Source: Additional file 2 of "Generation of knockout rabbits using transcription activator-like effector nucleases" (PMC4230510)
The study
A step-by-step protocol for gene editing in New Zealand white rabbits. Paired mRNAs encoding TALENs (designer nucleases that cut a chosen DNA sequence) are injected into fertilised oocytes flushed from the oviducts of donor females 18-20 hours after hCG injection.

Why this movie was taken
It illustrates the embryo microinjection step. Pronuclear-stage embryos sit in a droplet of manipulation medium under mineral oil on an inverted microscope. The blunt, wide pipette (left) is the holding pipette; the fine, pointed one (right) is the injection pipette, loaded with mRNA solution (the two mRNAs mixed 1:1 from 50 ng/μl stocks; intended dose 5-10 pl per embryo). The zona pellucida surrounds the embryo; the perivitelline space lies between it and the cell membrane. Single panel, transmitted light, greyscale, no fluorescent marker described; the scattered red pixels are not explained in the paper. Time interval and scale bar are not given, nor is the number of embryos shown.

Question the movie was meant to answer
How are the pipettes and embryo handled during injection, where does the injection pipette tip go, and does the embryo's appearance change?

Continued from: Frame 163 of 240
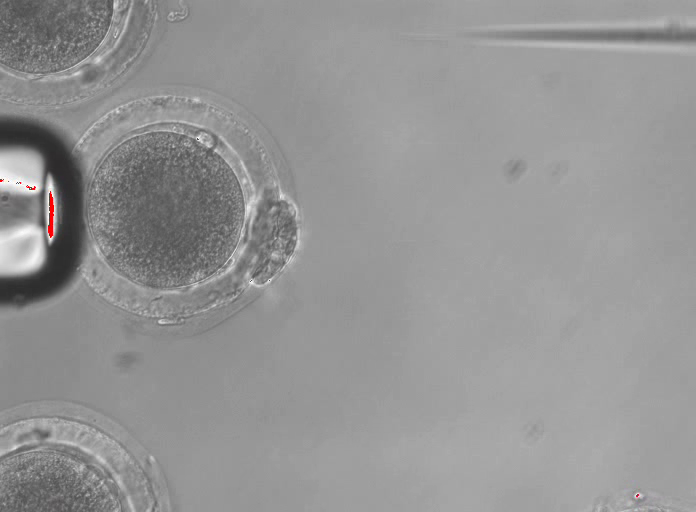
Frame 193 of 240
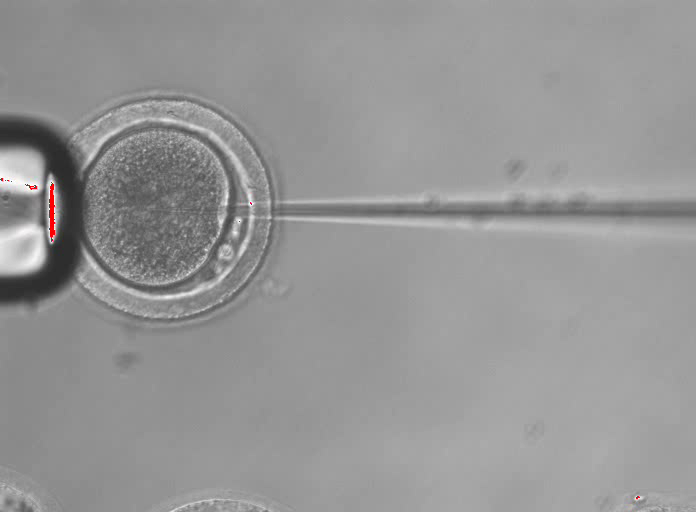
The zygote with the cumulus cluster takes the needle in the orientation it rolled to, and then keeps its contents. The needle crosses the upper edge of the cluster, the coat and the zona, and a faint streak runs inside the cell outline, away from the presumed polar body; markings on the shaft place the tip about two-thirds of the way across, then near mid-cell. After withdrawal the margin is round and smooth, without a clear notch or line, and no granules spill out. The membrane therefore either resealed quickly or only folded around the tip; mRNA release is again not visible. The cluster stays attached as the zygote moves away with the needle against its coat, so the coat holds it firmly.

A different zygote is now held and entered, apparently the neighbour that had waited beside the pipette, recognisable by rounded bodies under its zona and debris beside it. It therefore probably had not been injected during this film. It has almost no outer layer, like the second zygote. Its margin flattens where the needle enters, as a fine streak reaches toward the central cytoplasm. Granular material at that margin now appears as separate rounded bodies in a wider perivitelline crescent, probably polar bodies or fragments. Membrane indentation could widen the crescent, but the returning dark rim suggests that focus contributes.

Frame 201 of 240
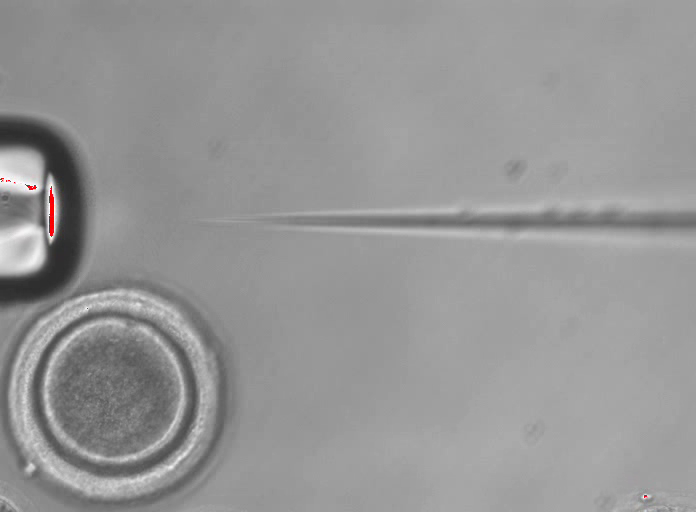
The lightly coated zygote keeps its contents as the needle leaves, but its cell margin recovers little. While the needle is in, the tip stays just past the cell's centre, and the flattened margin stands back from the zona. Once the needle is gone, the gap at the entry site narrows only slightly and remains about twice as wide as before entry. Lasting membrane indentation could do this, although the lingering dark rim means focus may exaggerate it. No granules spill and the zona shows no open track. The membrane either resealed or folded around the tip without breaking. No swelling or clearing shows mRNA release.

The rounded bodies persist in the crescent without the needle, so they are separate from the main cell and not produced by its indentation. They are still probably polar bodies, perhaps with fragments.

The needle then returns along the coat and sweeps the zygote off the pipette. Curved motion streaks and a speck on the coat, if it is the same one, suggest a turn of about 100 degrees. The freed zygote is one round cell without visible lysis. Its dark rim and smaller outline have returned with defocus, without needle contact, and the bodies and entry site can no longer be followed.

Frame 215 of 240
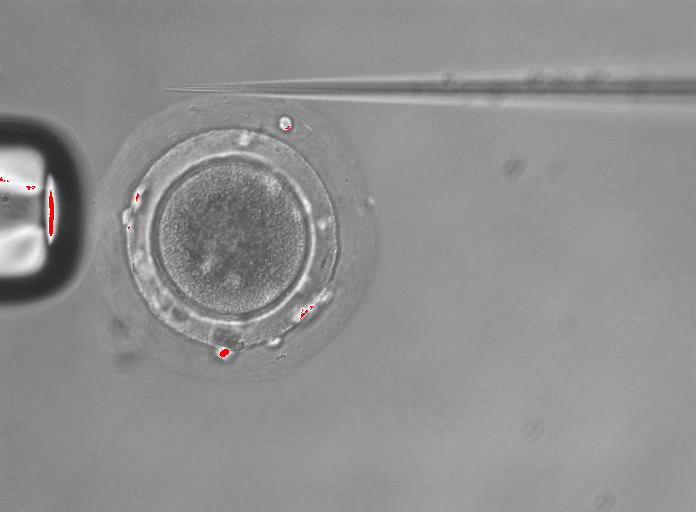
A differently coated zygote, uncleaved and unpierced in this interval, is now brought beside the holding pipette. A broad, nearly clear layer surrounds its zona, slightly thicker than the zona itself, with a bead embedded in it and bright bodies at its base. This is the strongest support so far for oviduct mucin, which probably trapped cumulus cells or sperm as it built up. The nearly bare zygotes may have spent less time collecting mucin, or lost it in handling.

As it approaches, bodies on the zona turn about 20 degrees, and pale cytoplasmic patches turn roughly as far, so coat and cell again move together. The needle ends along the coat without visible denting and probably pushed it, though flow or stage movement may contribute. The patches could be pronuclei; no envelope is resolved. Its earlier injection history is unknown.

The lightly coated zygote was still whole when it left view, so its later recovery cannot be followed.

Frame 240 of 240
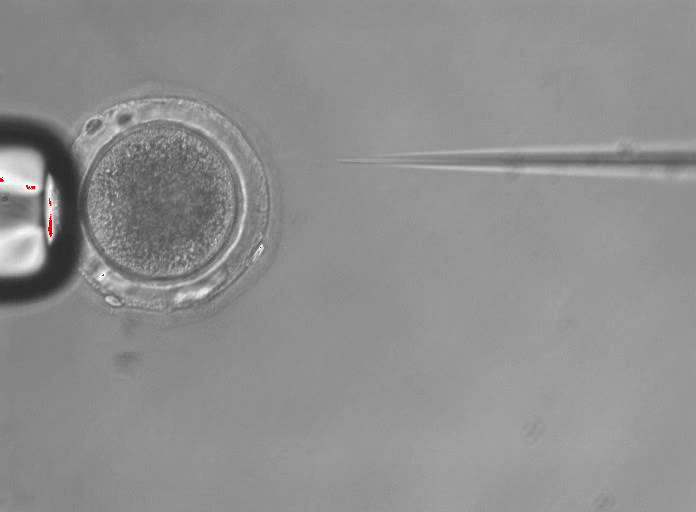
The heavily mucin-coated zygote lets the needle through at its equator and keeps its contents. On the first thrust both the zona and the cell margin flatten broadly, and shaft position puts the tip near the far side, so the load bears on coat and cell together. Cell and zona then round up, leaving only a small dent at the shaft, as the needle backs out to about mid-cell and is held there. Because the zona relaxes too and the needle is retreating, this recoil alone does not show that the membrane broke. Neither swelling nor mRNA release is visible.

After withdrawal, a fine line absent beforehand runs inward from the entry site, probably a closing needle track or collapsed membrane fold, and the better evidence of a breach. No granules spill. The pale spots persist, and a faint ring near the cell centre could be a pronuclear outline.

The needle returns beside the coat, and the zygote moves away from the pipette, still whole, and out of view with its later recovery unrecorded. A differently coated, uncleaved zygote, brought in with the needle along its coat, now sits against the holding pipette, its history unknown, with the needle clear. The film thus shows immediate survival, not TALEN translation or cutting.

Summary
Injected TALEN mRNA needs only a zygote's ribosomes; in other work, the translated nucleases then enter the nuclei and cut DNA. The film shows the mechanical step: uncleaved rabbit zygotes letting a needle through their coats. Ten embryos, apparently all different, are entered, one of them twice. Markings on the needle shaft place the tip at or beyond mid-cell in each. The first and second kept their shape (frames 1-46). The third took a thrust about four-fifths across, and kept a small notch (53-59). The fourth withstood two entries, the second leaving a fine inward line (63-93). The fifth was entered to about mid-cell (93-108) and the sixth first more deeply (108-127). The seventh dented under load and kept a fine line (139-157). A zygote with attached cells rolled into place (162-163), then was entered; a lightly coated one stayed partly flattened at the entry (163-201). A heavily mucin-coated one flattened with its zona, rounded up and kept a line (215-240). The last embryo is held with the needle clear. No lysis was seen, but later recovery was not followed.

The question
Partly answered. Handling is clear: suction anchors each embryo, the needle enters near the equator, and it then returns along the coat and pushes the embryo off (frames 17-19, 44-46, 127-128, 199-201). The tip crosses the zona and lies near the middle of the cell outline, after a deeper first thrust in several embryos (53-56, 82-85, 117-121, 223-228). No targeting of a pronucleus is shown, and intact membrane could still surround some tips. Appearance changes little: flattening, sometimes a small notch or line (57-58, 86, 150-157, 229-232), without visible leakage or swelling. The dark perivitelline rim is mainly optical. mRNA release and TALEN activity are not shown.

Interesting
1. Mucin-like coats range from nearly absent to thicker than the zona (frames 193, 215-240). This could reflect time in the oviduct or loss in handling. The variation is clear; its cause is a guess. Staining mucin in embryos flushed at timed intervals, before and after handling, would separate these.

2. The needle often overshoots the cell centre and is then drawn back before withdrawal (53-56, 82-85, 117-121, 223-228), and some zygotes keep a line or notch. The overshoot could serve to break an elastic membrane, or simply reflect the force needed to cross the coats; I am confident of the tip positions, not of piercing. Co-injecting a fluorescent dextran, with a membrane dye and calcium imaging, would distinguish folding from a resealing wound.

3. Cell and zona turn together, even through about 100 degrees (128, 163). Fluid drag in the narrow perivitelline space or matrix tethers could couple them. I am fairly confident of the shared rotation, unsure of the link. Tracking labelled zona and membrane while rolling embryos, with the space widened osmotically or its matrix digested, would test this.

